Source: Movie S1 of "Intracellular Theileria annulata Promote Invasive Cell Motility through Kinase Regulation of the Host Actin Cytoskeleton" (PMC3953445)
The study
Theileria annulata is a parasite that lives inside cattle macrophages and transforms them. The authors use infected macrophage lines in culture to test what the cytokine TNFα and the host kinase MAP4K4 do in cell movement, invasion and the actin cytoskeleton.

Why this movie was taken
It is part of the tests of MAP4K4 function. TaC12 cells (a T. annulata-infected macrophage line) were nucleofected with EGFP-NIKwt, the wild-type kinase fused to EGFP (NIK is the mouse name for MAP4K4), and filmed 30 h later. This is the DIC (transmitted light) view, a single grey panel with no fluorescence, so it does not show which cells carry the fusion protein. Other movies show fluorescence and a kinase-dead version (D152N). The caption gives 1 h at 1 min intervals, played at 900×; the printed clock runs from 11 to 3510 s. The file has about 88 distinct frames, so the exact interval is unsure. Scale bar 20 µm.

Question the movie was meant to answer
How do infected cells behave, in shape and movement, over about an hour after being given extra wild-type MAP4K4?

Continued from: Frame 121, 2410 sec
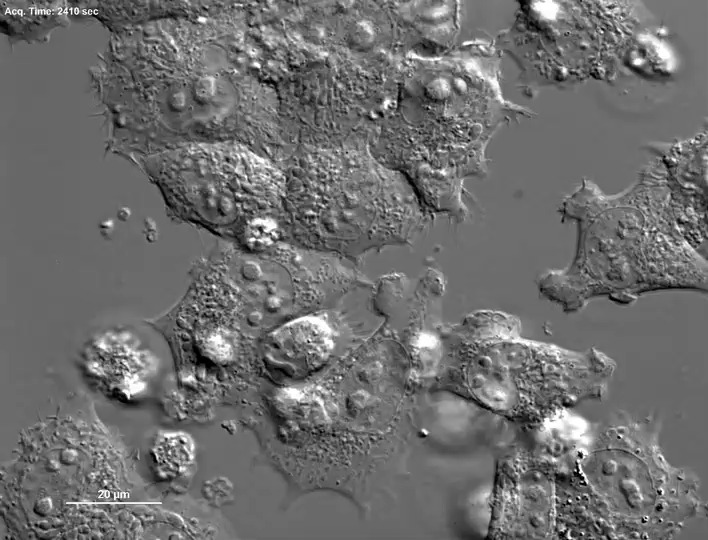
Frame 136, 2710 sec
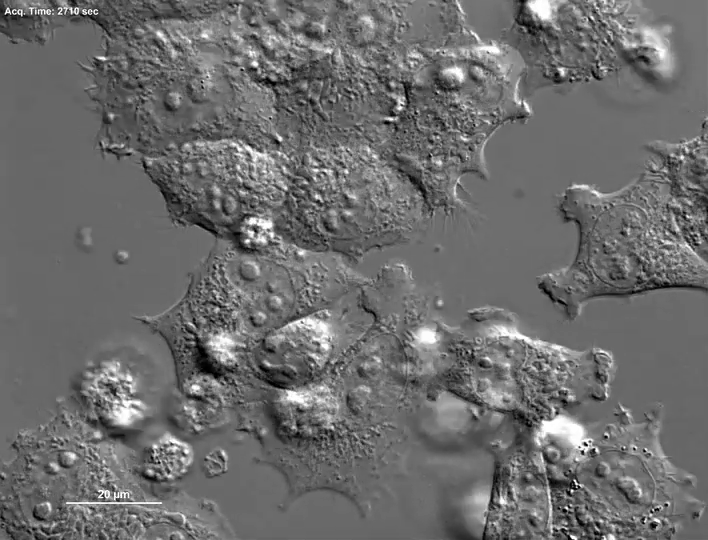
The polarised cell is converting its forward reach into body movement. Its nucleus advances about 3–4 µm, and its front bulges into a smooth lamella that now appears to touch the cell ahead. The outer spiky process shortens to a stub, and the flank behind it deepens into arcs between pointed anchors. A brush of fibres marks the rear as it draws in. Actin assembly at the front and myosin tension elsewhere probably explain this, with stepwise release of the rear continuing.

The fan beside the lodged cell loses its narrow knob, while the other flap persists and peaks. One of the two anchors I inferred has therefore probably failed. The lodged cell stays compact, its crease fading only late, still without dividing. The cell bordering it tightens its outer margin into a smooth arc ending in a longer spike, consistent with tension between adhesions.

The granular cell's flap collapses to a ridge while its far tip ruffles. The separate cell's lower corner narrows again, its nucleus unmoved. A coarse round body drifts about 6 µm, supporting loose attachment.

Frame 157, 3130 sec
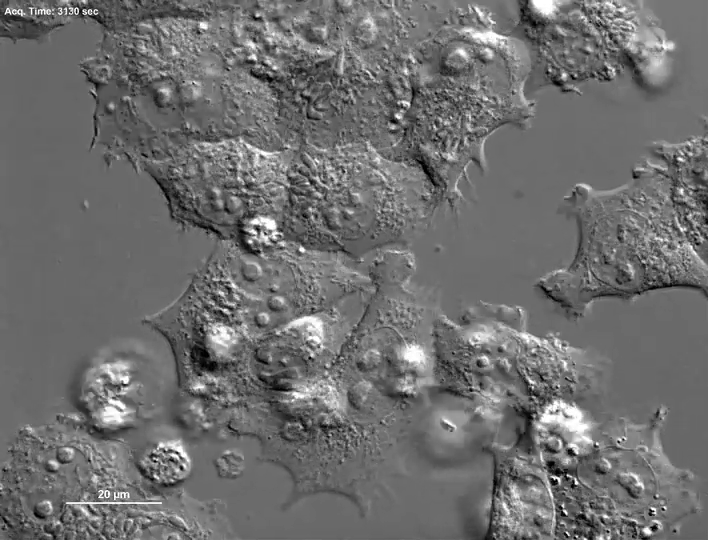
The polarised cell keeps advancing on the strength of a renewed front. Its nucleus moves about 4 µm, and its leading edge ruffles for a few minutes where it meets the cell ahead, then broadens against it. The rear tapers further but still ends in a brush of fibres, and the neighbour again extends into the space it leaves. Contact has not visibly slowed the nucleus, which argues against immediate contact inhibition here.

The large lower cell is moving its body into its lamella: the surviving flap extends about 3 µm to a rounded end close to the island cell above, granular cytoplasm enters the neck behind it, and the nucleus shifts nearly 2 µm the same way. The lodged cell loses its compact dome after about three minutes, becoming flatter and more creased; its nuclear envelope and nucleoli are clear at this point, so this is another reversible relaxation of an interphase cell, though focus contributes.

The granular cell's upper ridge grows into a square ruffle, then softens, while its thick far tip fades to a faint sheet, probably flattening or withdrawing. The separate cell's upper corner shrinks to a knob while the lower one rounds into a ruffle, its nucleus still in place.

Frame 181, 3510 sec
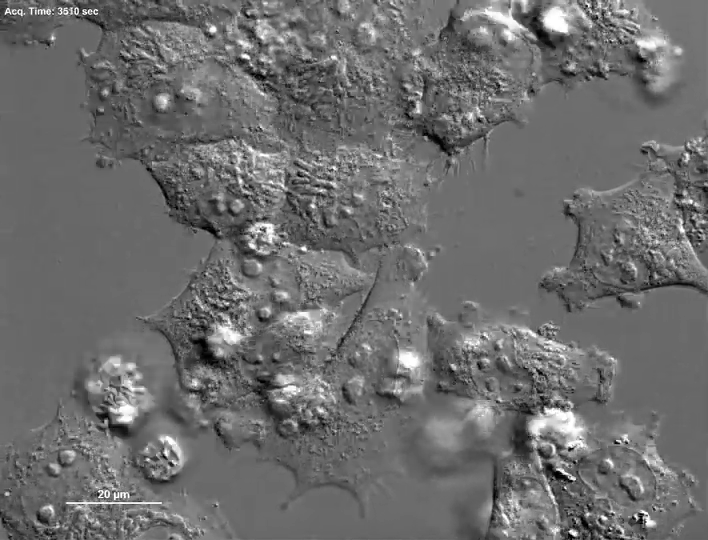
The polarised EGFP-NIKwt cell finally brings its rear forward with its nucleus. The tapered rear draws in by about 8 µm, leaving fibres where it had been anchored, while the nucleus moves roughly 6 µm toward the cell ahead. Its spiked flank shortens into a nearly straight edge, so the cell becomes rounder. Tension, probably from myosin, overcoming the last rear adhesions would explain this shortening.

The large lower cell's nucleus follows its lamella by about 2 µm more, while the arc at its opposite margin still holds. The granular cell's square ruffle sinks in the middle, leaving two rounded flaps that are fading by the end. Its faint far tip firms up into a ruffled edge, so it had flattened rather than withdrawn. The separate cell keeps both corners active without moving its nucleus. The lodged cell flattens further within the first few minutes and stays flat, though focus may add to this.

Over the hour, edges were remodelled in expressing and apparently non-expressing cells alike, but the one bright EGFP-NIKwt cell travelled about 38 µm while the other nuclei followed here moved about 2–11 µm. A single expressing cell cannot show that the kinase caused this.

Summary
These *Theileria*-transformed macrophages probably move by coupling actin-driven protrusion, adhesion turnover and myosin-driven retraction; DIC shows shape and movement, not these molecules. Most cells kept remodelling their edges with little net travel. The separate cell ruffled at both corners, sometimes together and sometimes in turn, while its nucleus shifted only about 2 µm. One polarised island cell travelled far, its nucleus moving about 38 µm in the hour. Its tail shortened by 430 s, and the nucleus then advanced at about 1 µm/min until 1030 s although the rear still held. The lower process let go by 1210 s, but the nucleus did not speed up: it slowed to about 0.4 µm/min by 1930 s, then kept to 0.6–0.7 µm/min as the rear tapered in steps. It met the cell ahead near 2710 s without stopping, and drew its rear in by 3610 s. So rear adhesion governed the cell's length more clearly than its nuclear speed. More slowly, the large lower cell pushed its lamella about 18 µm out and its nucleus about 11 µm after it, while its opposite margin stayed anchored. The lodged cell alternated between domed and flatter states; nuclear envelope or nucleoli showed through it in both, so it did not enter mitosis. Focus shifts make some of its changes uncertain.

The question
The movie answers partly. It clearly shows active ruffling, spikes and reversible lobes in most cells, with long-distance travel in one. The frames at 0011, 0850, 1450, 2110 and 3610 s show that cell's migration, and the same frames show the separate cell changing shape almost in place. DIC alone cannot tell which cell carries the kinase, but the companion fluorescence movie of the same field (S2) can: the travelling cell is the only one with bright EGFP-NIKwt, while eight other nuclei followed in the field, in cells near background, moved about 2–11 µm. In the kinase-dead movies (S3, S4), the one bright D152N cell kept its scalloped outline and its nucleus moved only about 4 µm. This fits wild-type kinase supporting motility, as reported for MAP4K4 in infected macrophages (PMC5354600). It is one cell per construct, without EGFP-only cells, and the wild-type cell also had free space to move into, so it is not proof. Ruffling itself does not need visible fusion protein. Tracking many matched expressing and non-expressing cells would be needed.

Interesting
1. Neighbour follows the migrating cell. As its rear narrowed (1030, 1930, 2410–3130 s), the adjoining cell spread into the space. This could be release from confinement, or pulling through a cell–cell junction. I am confident of the pattern but not the cause. Laser-cutting the contact, or traction-force imaging, could separate these.

2. Stable and labile edges in one cell. The large lower cell held the same arc between two anchor points from the first frame to the last, while its lamella repeatedly spread and folded yet crept forward with the nucleus behind it. Adhesion lifetime may differ between margins. I am confident of the arc and fairly confident that the lamella is its own, since their margin is continuous from about 1930 s. Tagged paxillin with TIRF imaging would test it, ideally with MAP4K4 levels measured.

3. Reversible rounding. The lodged cell rounded by 1750 s, elongated by 1930 s, compacted again by 2110 s and flattened after about 2900 s. This may be cycling cortical contractility or weak substrate adhesion. I am moderately sure, given the focus shifts. Z-stacks with a myosin reporter, with and without blebbistatin, would test it.

